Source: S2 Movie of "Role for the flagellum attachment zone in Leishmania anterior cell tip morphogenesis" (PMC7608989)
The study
The authors delete FAZ2, a protein of the flagellum attachment zone (FAZ), the cytoskeletal structure that joins the base of the flagellum to the cell body, in Leishmania mexicana. They examine cell shape, division and infection. In the promastigote form, grown in culture, the flagellum emerges from the anterior tip of an elongated cell body.

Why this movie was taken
It is one of two movies of live cell pairs, cited where the authors describe FAZ2 null mutant cells in culture. The caption does not repeat the genotype, but the text implies the FAZ2 null mutant. There is a single greyscale panel, apparently phase contrast, with no fluorescence colour shown. The parent line carries a green-tagged flagellum membrane protein (SMP1), which is not visible here. There are 53 frames; frame interval, total duration and scale are not given, and no clock or scale bar is printed.

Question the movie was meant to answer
How are the two cells and their flagella arranged relative to each other, and how do they move over time?

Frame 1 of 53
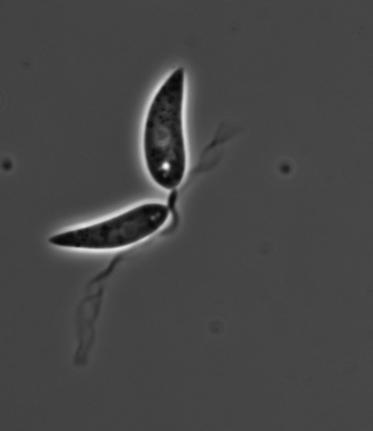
These are two *Leishmania* promastigotes, probably FAZ2 null, joined or held close at their flagellum-bearing anterior ends. Each body is shaped by a corset of microtubules beneath the membrane. The flagellum grows from a basal body inside the flagellar pocket, a membrane invagination at the anterior end, and the FAZ fastens it to the pocket neck as it leaves. In normal promastigotes, beats mostly start at the flagellar tip and run toward the base, pulling the cell flagellum first. Division cleaves from anterior to posterior, so sisters typically part last at their posterior tips. The experiment asks whether weakening this attachment disturbs the anterior tip and the separation of daughters.

Here the tapered posterior tips point away from each other and are already free, while the blunt anterior ends meet at a short, thick, dark strand. That is the reverse of the usual last contact, so the pair may be sisters held by a persistent flagellar or membrane link, though entangled flagella could look similar. One flagellum extends beside the upper cell and another past the lower cell; their doubled, faint outlines suggest beating. Their bases converge at the junction, so I cannot yet assign each flagellum to its cell.

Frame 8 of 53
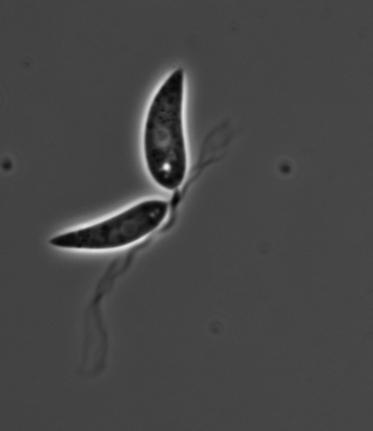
Both flagella are beating, so their axonemal dynein motors are active, yet the pair goes nowhere. The distal flagella take a new waveform in almost every frame, confirming that the doubled outlines are beat positions blurred within one exposure. Wave direction cannot be read at this sampling. The bodies stay in place apart from a very slight tilt of the lower cell. Because the flagella point in nearly opposite directions, their pulls probably largely cancel, though bodies stuck to the glass would look similar.

The link itself flexes but holds. By frame 8 the flagellum beside the upper cell can be followed down to the dark node between the anterior tips, while the strand from the upper cell continues along the lower cell toward the other flagellum. This suggests that the flagella cross, each extending past the other cell, and that they are joined close to their bases. Overlap at the node still leaves that assignment, and fusion versus entanglement, unresolved.

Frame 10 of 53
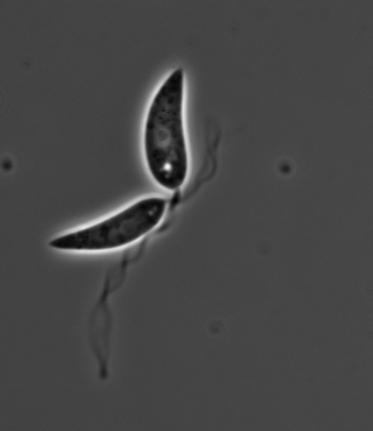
The link between the anterior tips still holds while both flagella keep beating, so dynein-driven bending is being absorbed by the free flagella rather than moving the pair. The flagellum beside the upper cell leaves the junction at a flatter angle by frame 10, then curves back toward that cell. It looks single near the junction and doubled farther out, as expected if its base is held and sideways motion grows toward the tip. The other flagellum also takes a new set of bends.

The upper body stays put, and the lower one tilts only slightly, its posterior tip dipping as its anterior end draws back a little. A short, thin strand now shows more clearly between that anterior end and the dark node, so both cells appear to connect to the node just outside their bodies. This fits a join between the flagella close to their exits, probably membrane-based, but tight entanglement remains possible. No separation is visible.

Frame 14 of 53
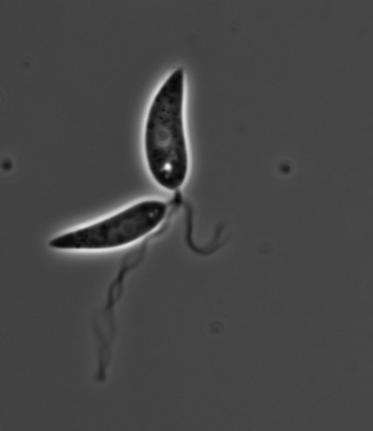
The flagellum that lay beside the upper cell swings around its held base, sweeping past the node until it points away from that cell and hooks into a deep J. The swing builds steadily over the interval. By frame 14 the part nearest the node is a sharp, single line while the tip is still doubled, so the base is moving slowly and the tip is still beating. Wild-type *Leishmania* can switch from fast, symmetric tip-to-base waves to slower, asymmetric base-to-tip bends that reorient the cell (PMC7595685). This may be such a bend, though passive swivelling at the link could contribute. The other flagellum keeps its small, short-wavelength bends, so the two axonemes beat independently.

The upper cell and the node barely move, but the lower cell's anterior end dips by about 3° from frame 11 to 14 as the flagellum swings, so some of the force may reach that cell. The large swing does not loosen the link. This favours a firm join near the flagellar bases over loose entanglement. The flagella no longer point in opposite directions, yet the pair stays put, so my earlier idea of cancelling pulls is weaker and some adhesion to the glass more likely.

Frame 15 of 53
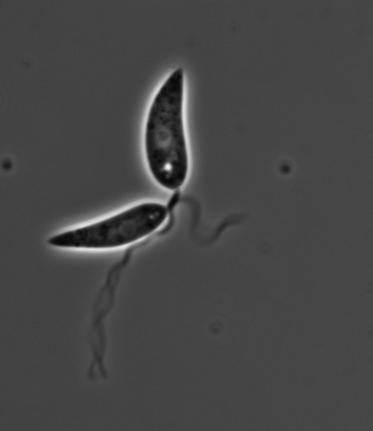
The link works like a short, stiff bar between the two anterior ends, while both flagella keep bending on either side of it. In frame 15 the dark node has become a thick, oblique rod running from the upper anterior end to the lower one. The lower cell tilts slightly the opposite way from before, so the link can pivot a little and pass on small forces, but it neither stretches nor breaks.

The J-shaped flagellum becomes an S: it arches just outside the link and its tip uncurls outward. Its inner part is now the fainter, broader one, so dynein-driven bending probably reaches almost to the link, unless that part has left focus. The other flagellum leaves the rod's lower end and curls tightly around the lower anterior tip.

The flagella now emerge near opposite ends of the rod. They could overlap antiparallel within it, or each could belong to the nearer cell, with a membrane bridge between their bases. That second option makes my frame 8 crossing less certain.

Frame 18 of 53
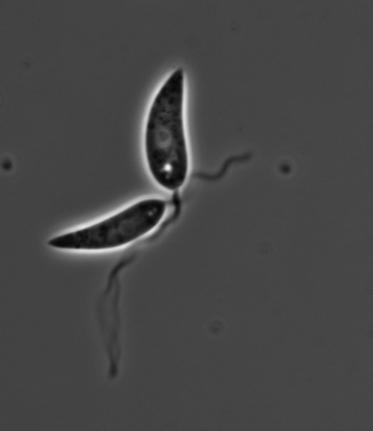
The crossed-flagella arrangement now looks likely again. As the link pivots upright and bows away from the lower cell, one thick strand can be followed from the upper anterior tip, around the lower anterior end and toward the flagellum trailing past the lower cell. By frame 18 a separate thin strand joins the lower anterior tip to the node, with a faint trace continuing toward the other flagellum. This weakens my frame 15 alternative that each flagellum belongs to the nearer cell, though the overlap still hides the exact path.

The flagellum that had swung away comes back toward the upper cell by frame 18, so its large bend is reversible. It fades midway, through fast motion or leaving focus, then sharpens. The other flagellum stays doubled distally, still beating. The lower body tilts slightly, its anterior end rising, while the upper stays put. The join thus probably acts as a flexible hinge between proximal flagella rather than the stiff bar I described; no separation is visible.

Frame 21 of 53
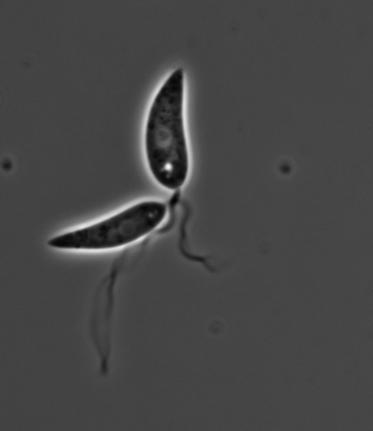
The mobile flagellum makes a second large swing around its held base, so reorientation at the join is repeatable. From beside the upper cell it sweeps outward and ends pointing away from that cell. The fast phase comes first, when the shaft is reduced to several faint outlines. The part near the node then settles while the distal half is still blurred, and by frame 21 most of the shaft is sharp, with only the tip doubled. This lag fits active bending near the base with the tip dragged behind by the fluid, though swivelling at the node could give the same order.

The other flagellum keeps its small, doubled beat, again showing that the axonemes work independently. The link shortens in outline into a slanted dark rod, and the strand from it hooks tightly around the lower anterior tip. The thin strand to that tip is no longer separate, so these frames do not strengthen the crossed arrangement. The lower cell's anterior end dips by about 3° from frame 19 to 21, as it did during the first outward swing, while the upper cell keeps still and the join holds.

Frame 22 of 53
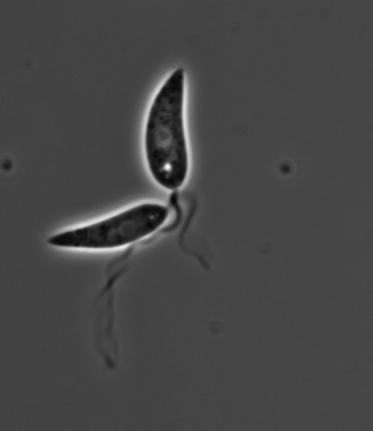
The join flexes again without giving way, and the strand leaving it bends outward as a unit. The link turns upright, and the strand that had hugged the lower anterior tip bows away from it into a smooth arc. That strand can be followed from the upper cell's tip, through the node and back beneath the lower cell, where a faint trace leads toward the trailing flagellum. This again supports the trailing flagellum belonging to the upper cell, although the cell edge hides part of the path.

The mobile flagellum stays pointing away from the upper cell but deepens its bend near the base, forming an S. Its inner part blurs and fades before the node, probably through movement or loss of focus, so I cannot trace it to the lower cell. Its base and the bowed strand shift outward together, which could reflect coupling at the join or separate bends. The trailing flagellum keeps beating, its doubled outlines now crossing; the lower body tilts only slightly.

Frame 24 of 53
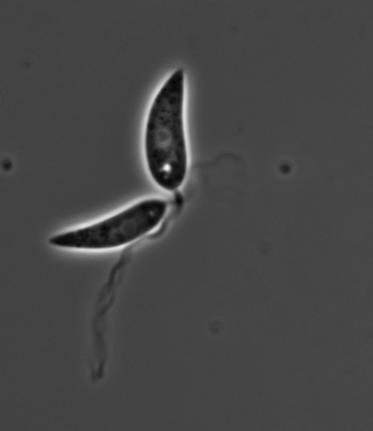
The mobile flagellum swings back toward the upper cell, completing a second reversible sweep and showing that its large bends alternate in direction while the join holds. It first shifts outward and fades through motion or loss of focus. It then makes most of the swing before frame 24, when its faint outer part extends sideways from beside the upper cell. This return could be active bending near the base, elastic recoil, or both.

The lower cell rocks with it: having dipped after the outward swing, its anterior end rises by about 4° on the return, as it did on the first return, whereas the upper cell hardly turns. The mobile flagellum's force thus seems to reach the lower cell most, as expected if it grows from that cell.

The join pulls into a compact dark node as the bowed strand folds back into a small wave against the lower cell. This exposes a thin strand from the lower anterior tip to the node, with a faint stub continuing beyond it toward the mobile flagellum. That strengthens the crossed arrangement, although a gap in the trace remains. The trailing flagellum keeps its small, doubled beat.

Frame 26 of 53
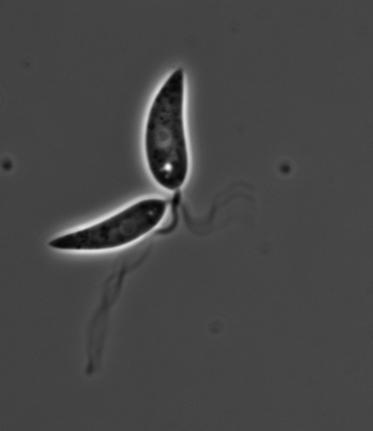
The mobile flagellum starts a third outward swing, away from the upper cell, so its dynein-driven bending keeps reversing while the join holds. It moves fast at first: in frame 25 its positions are smeared between the upper cell's side and a faint curve below the node. By frame 26 it dips from beside the node into a U-shaped bend, then rises to a doubled, still-beating distal part.

The strand leaving the link bows out from the lower cell at the same time, as in frame 22, having folded back during the return swing. This repeated pairing makes mechanical coupling through the join more likely, though independent bends could coincide.

The trailing flagellum's faint proximal part now curves toward the end of that strand, leaving only a short gap at the lower cell's edge. The thin strand from the lower anterior tip still reaches the node opposite the mobile flagellum. Both strengthen the crossed arrangement. The lower body tilts slightly, posterior tip dipping; the upper stays put.

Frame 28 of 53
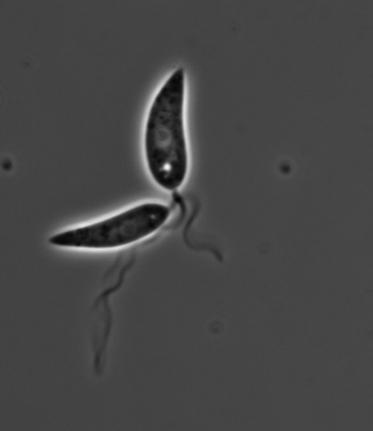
The mobile flagellum completes its third outward swing while the join holds, so it repeatedly alternates between the same two sides. By frame 27 the shaft nearest the node is already sharp and the tip still doubled; by frame 28 the distal shaft has settled into a single S pointing away from the upper cell. This repeats the base-first settling seen earlier and again fits a dynein-driven bend near the base with the tip lagging. The innermost arch then blurs, so another bend may be starting there.

The node tilts outward and the strand leaving it stays bowed, as on the last outward swing, which supports mechanical coupling. The strand fades as it curves back, but a faint trace along the lower cell's edge now narrows the gap to the trailing flagellum, favouring the crossed arrangement. The trailing flagellum forms new short waves. The lower body tilts back slightly, anterior end dipping and posterior tip rising, while the upper stays put, so the pair gains no net movement.

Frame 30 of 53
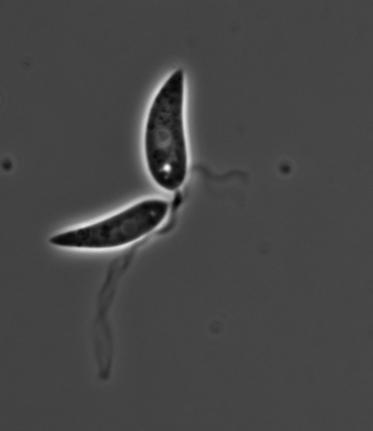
The mobile flagellum reverses for the third time and swings back toward the upper cell, so its outward and return bends alternate regularly while the join holds. The base leads: in frame 29 the inner shaft has already risen beside the upper cell while the faint outer part still points away. By frame 30 the outer part has followed and extends sideways from that cell, faint and doubled. This order fits a new bend starting near the base, although elastic recoil or swivelling at the join could also begin there.

The lower cell's anterior end rises again by nearly 3°, so it has now dipped after each outward swing and risen on each return. The upper cell turns only about 1°. This rhythm again suggests that the mobile flagellum acts mainly on the lower cell.

As in the previous return, the link shortens in outline to a compact dark node and its strand folds back against the lower cell, which may reflect mechanical coupling. In frame 29 the folded strand runs along the cell's edge almost continuously into the trailing flagellum, the clearest support yet for that flagellum belonging to the upper cell. The trailing flagellum keeps its small beat.

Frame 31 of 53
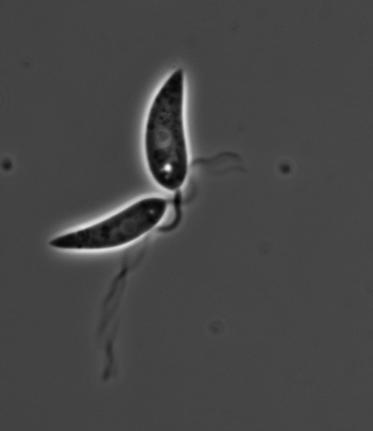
The crossed arrangement is now close to directly visible: each cell's flagellum probably passes through the join and extends past the other cell. As the node opens out in frame 31, a thin strand from the lower anterior tip meets it, and a faint arc continues on the far side, curving up toward the mobile flagellum and narrowing the earlier gap to a short stretch at the upper cell's edge. The upper cell's strand runs through the same point and bows sharply around the lower anterior end. The join therefore looks like a short contact near both bases, though fusion and tight entanglement remain possible.

The strand bows out while the distal mobile flagellum still lies beside the upper cell, even slightly higher. My simple pairing of bowing with the outward swing is thus weaker, unless the mobile flagellum's arched base is starting the next swing and its tip lags. Both distal flagella remain doubled and beating; the lower posterior tip dips slightly, and the join holds.

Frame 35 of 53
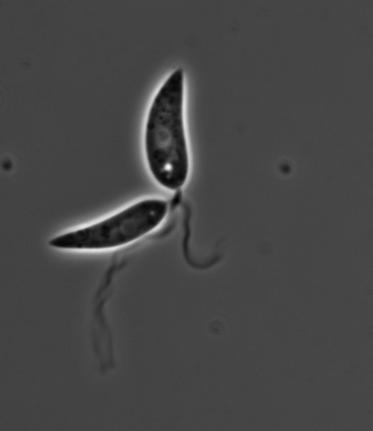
The mobile flagellum makes its fourth outward swing, and the base leads again. In frame 32 its distal part is still beside the upper cell, briefly sharp, while the faint arc beyond the node widens. The shaft then smears in the fast phase at frame 33, points away by frame 34, and settles into a J by frame 35 with only its tip blurred. This supports the frame 31 idea that a new bend was starting at the base, probably driven by dynein.

The upper cell's strand stays bowed until the swing is under way, then folds against the lower cell as the link shortens to a dark node. Earlier it bowed on outward swings, so I withdraw the fixed pairing: the two flagella probably bend at their own rhythms, with at most loose coupling. In frame 34 the folded strand runs almost into the trailing flagellum, supporting the crossed arrangement, though the mobile shaft briefly lines up with the upper tip. The bodies barely move and the join holds.

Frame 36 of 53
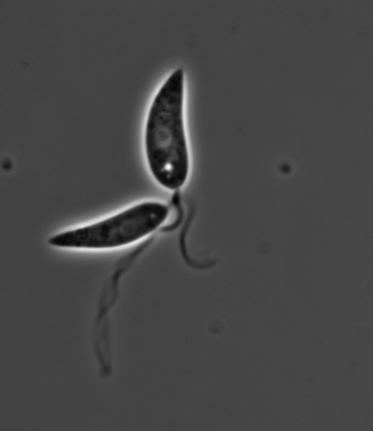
The two flagella are in different phases of bending. The mobile flagellum's outer shaft has finished its fourth outward swing and sharpens into a single J, while its innermost part shifts outward, leaning toward the upper cell's side and fading before the node. That part is probably starting the next dynein-driven bend, though it may simply have left focus.

Meanwhile the upper cell's strand springs from its fold into a smooth C around the lower anterior tip as the link turns upright. It bows while the mobile shaft is nearly still, again arguing against pairing with the swing, although loose coupling to the mobile base remains possible.

The strand and mobile shaft are now clearly separate, so their alignment in frame 34 was probably overlap. The trailing flagellum's straightened proximal part reaches the lower cell's edge close to the strand's end, supporting the crossed arrangement, but the mobile flagellum's path to the lower cell has a gap. The lower body tilts slightly and the join holds.

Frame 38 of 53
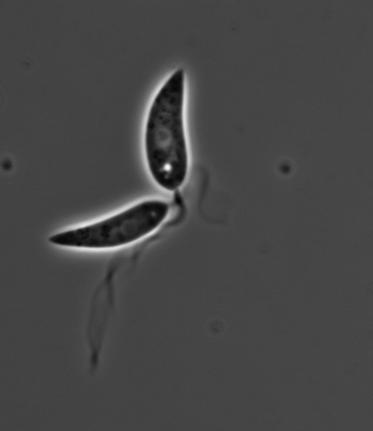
The mobile flagellum begins its fourth return toward the upper cell, supporting the idea that a new bend was starting near its base. In frame 37 its inner visible part has already risen beside that cell, while the hooked tip smears into several faint arcs. By frame 38 the whole shaft has shifted up and outward, still faint, with the tip lagging and pointing away. This order fits a dynein-driven bend near the base dragging the rest through the fluid, though the innermost path remains hidden and swivelling at the join is possible.

The upper cell's strand stays bowed around the lower anterior tip, whereas it folded on earlier returns, further weakening any fixed coupling. The trailing flagellum keeps beating and forms sharper proximal bends. In frame 38 that proximal part runs along the lower cell's edge almost to the strand's end, strengthening its assignment to the upper cell. The bodies barely move and the join holds.

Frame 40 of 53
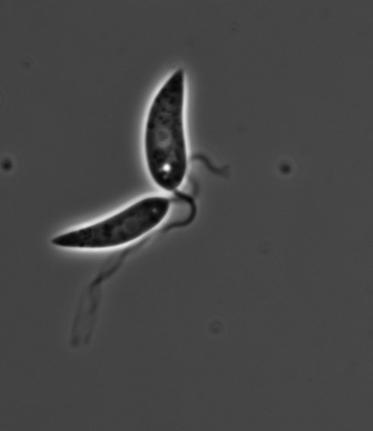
The mobile flagellum completes its fourth return to the upper cell's side while the join holds. Most of the travel is over by frame 39, when the lagging distal part has caught up and extends sideways from that cell, still doubled. By frame 40 it is a sharper wave with only the tip blurred, so the tip again settles last.

The upper cell's strand meanwhile bows into a wide, smooth C, opening the node and giving the clearest view yet of the crossing. The thin strand from the lower anterior tip meets the upper cell's strand close to its exit, and a faint arc continues beyond, along the upper cell's edge toward the mobile flagellum. Only a short gap remains, strongly favouring the crossed arrangement, with contact near both bases. This resembles frame 31, so the arc may be a new dynein-driven bend preceding another outward swing.

The trailing flagellum keeps beating and shifts toward the lower cell's posterior. The lower body tilts slightly, its posterior tip dipping.

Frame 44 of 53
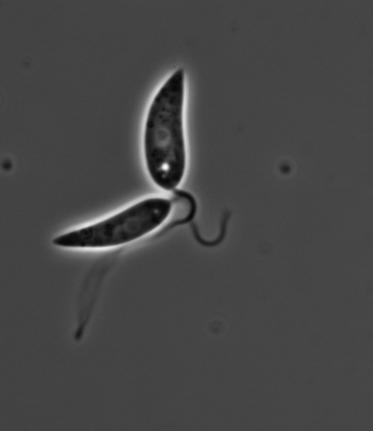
The mobile flagellum makes its fifth outward swing while the join holds. As predicted at frame 40, the base leads: the arc beyond the node widens in frame 41 while the distal part still lies beside the upper cell. The shaft then smears in a fast phase, becomes a faint S by frame 43 and settles into a sharp J. This again fits a dynein-driven bend starting near the base.

By frame 44 the shaft leaves the outer side of the upper cell's C-shaped strand, well beyond the node. Since the arc was separate earlier, the two flagella probably now lie side by side there, so only the contact nearer the bases need be fixed; simple overlap is possible. The strand stays bowed throughout, unlike the fourth swing, and in frame 42 continues almost into the trailing flagellum, supporting the crossed arrangement.

While the C is widest, the trailing flagellum's tip is drawn in, lying about a fifth nearer the lower anterior tip than at frame 38. This would fit a single flagellum with more of its length taken up in the C, though bending out of focus could also shorten it. Its shaft stays blurred while its tip is dark and nearly still from frame 41, either a quiet point of the beat or a brief hold on the glass. The bodies barely move.

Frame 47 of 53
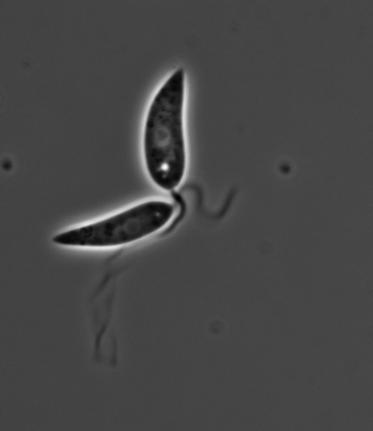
The mobile flagellum begins its fifth return toward the upper cell, again with the base leading. It holds its J through frame 45, then fades as its inner part lifts. By frame 47 that part arches beside the upper anterior tip while the distal bend still points away, as expected if a new dynein-driven bend starts near the base.

The upper cell's strand folds into a small wave against the lower cell in frame 46, then hugs its anterior tip as a smooth arc. The mobile shaft is now clear of it, so their meeting in frame 44 was overlap or a passing contact, and any lasting join lies nearer the bases. The mobile flagellum's path back to the lower cell is hidden.

The trailing flagellum's tip stays put until frame 45, then moves off, doubled and beating, as the shaft swings away from the lower cell's posterior end. Its free part reaches farther again just as the C collapses, as expected if the two are one flagellum. Any hold on the glass was temporary. The lower cell's anterior end dips by about 3°, as after earlier outward swings, while the upper cell stays still and the join persists.

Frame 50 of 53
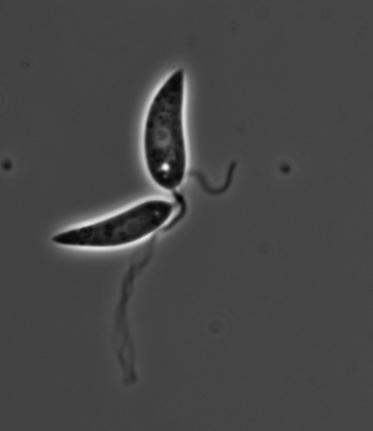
The mobile flagellum continues its fifth return toward the upper cell, but more gently than before. Earlier returns smeared the shaft in a fast phase, whereas here its S-shape shifts steadily up beside the cell and stays a single line. By frame 50 even the tip is sharp, so the bend travels with little change of form. Slow dynein-driven bending near the base, or a slow pivot at the join, could both carry it. The innermost part disappears at the upper cell's edge, so its path to the lower cell stays hidden.

The trailing flagellum keeps its fast, doubled beat while its whole shaft swings toward the lower cell's anterior end and straightens away from the body. Its proximal part now reaches that cell's edge just beside the end of the upper cell's strand. In frame 48 the two run almost continuously along the edge, again supporting its assignment to the upper cell. The bodies stay put and the join holds.

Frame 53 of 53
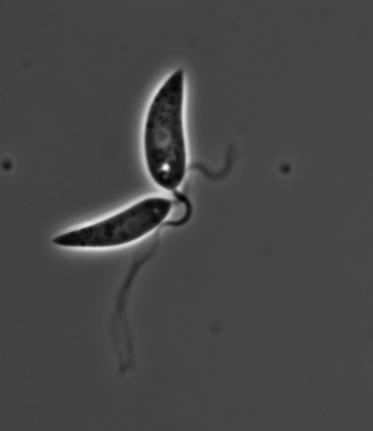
The mobile flagellum ends its fifth return beside the upper cell while the join holds. It keeps drifting up slowly, its S flattening, and by frame 53 its distal part blurs and fades, through faster movement or loss of focus.

The upper cell's strand springs from the lower anterior tip into a smooth C by frame 52. This reopens the node: a thin strand from the lower tip meets it, and a faint arc continues up the upper cell's edge toward the mobile flagellum. The C's far end reaches the lower cell's edge beside the start of the trailing flagellum, which keeps beating. Both again favour crossed flagella. At frames 31 and 40 this layout preceded an outward swing, so another dynein-driven bend may be starting.

The lower body tilts slightly, its anterior end rising as on earlier returns. Through five swings the pair neither separates nor swims away, so the contact near both flagellar bases is durable but flexible. Phase contrast cannot show what it is made of. Other accounts of FAZ2 null promastigotes describe a membranous connection between the daughters' flagella that delays their separation (PMC9024700, PMC10953051), so a membrane bridge is more likely here than entanglement if these cells are mutant.

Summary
Two promastigotes, probably FAZ2 null, stay joined at their anterior ends from frame 1 to 53 while both flagella beat. The posterior tips are free throughout. This reverses the usual division order, in which the furrow runs from anterior to posterior and late sisters touch posterior tip to posterior tip (PMC10927142). The contact lies just outside the cell bodies, near the flagellar bases. It flexes as the flagella bend but never opens.

Both flagella begin with a small, fast beat, and the trailing one keeps it. From about frame 10 the mobile flagellum changes to large, slow swings away from the upper cell, pointing outward by about frames 14, 21, 28, 35 and 44 and returning by about 18, 24, 30, 40 and 53. The cycle takes about seven frames, then slows. Its base often leads and its tip settles last, which resembles the asymmetric base-to-tip beat known in *Leishmania* (PMC7595685), although pivoting at the join could contribute.

The lower cell rocks by about 4–6° with each swing, anterior end dipping after the outward stroke and rising on the return. The upper cell turns by no more than about 3° overall, with no clear link to the swings. The pair makes no net progress, so the bodies are probably held loosely on the glass; the lower one can still turn about its middle.

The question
The movie answers this largely. It clearly shows that the cells meet anterior end to anterior end and that the flagella bend independently while the bodies stay in place apart from the lower cell's rocking (frames 1, 28 and 53). Each flagellum probably belongs to the cell farther from its free end, so the two cross near their bases. Frames 18, 31, 40 and 53 show the thin strand from the lower tip meeting the upper cell's strand, and frames 29, 38 and 48 show that strand running almost into the trailing flagellum. The rocking supports this independently, since the mobile flagellum moves the lower cell most. Short hidden stretches keep it from being certain.

The movie cannot show what the join is made of, how it formed, or whether FAZ2 loss caused it, since there is no control here. Other accounts of FAZ2 null cells report a membranous flagellum-to-flagellum connection that delays daughter separation (PMC9024700, PMC10953051). The study's companion pair (S1 Movie) is joined in the same way throughout, and its S5 Movie is a tomogram of a bridge between two flagella.

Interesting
1. The two flagella use different beat patterns side by side, but the mobile one starts with the fast beat and switches. In S1 Movie one flagellum makes the opposite change, from slow, large bends to a fast, small beat. These are therefore probably switchable states rather than fixed differences between flagella. Loss of another FAZ protein, FAZ5, gave persistent base-to-tip beating in two example cells (PMC7595685), so a FAZ defect could favour the slow state. I am confident of the switch, not its cause. High-speed imaging of unjoined mutant and parental cells, with a calcium sensor, could test it.

2. If the flagella cross, the trailing one is much longer, nearly two cell-body lengths against about one. This would fit sisters inheriting an old and a new flagellum, because the new one is still shorter when division ends (PMC10927142). I am moderately sure of the length difference, given the hidden stretches. Pulse-chase labelling of an axonemal protein would identify the older flagellum.

3. The join survives five swings while the strand beyond it folds and bows freely, so the hold is probably local. A membrane bridge is the best explanation, mainly from the other work above; this movie alone cannot exclude entanglement. Imaging the SMP1 tag in this kind of pair, and photobleaching it on one side to see whether label crosses, would show whether the membranes are continuous.

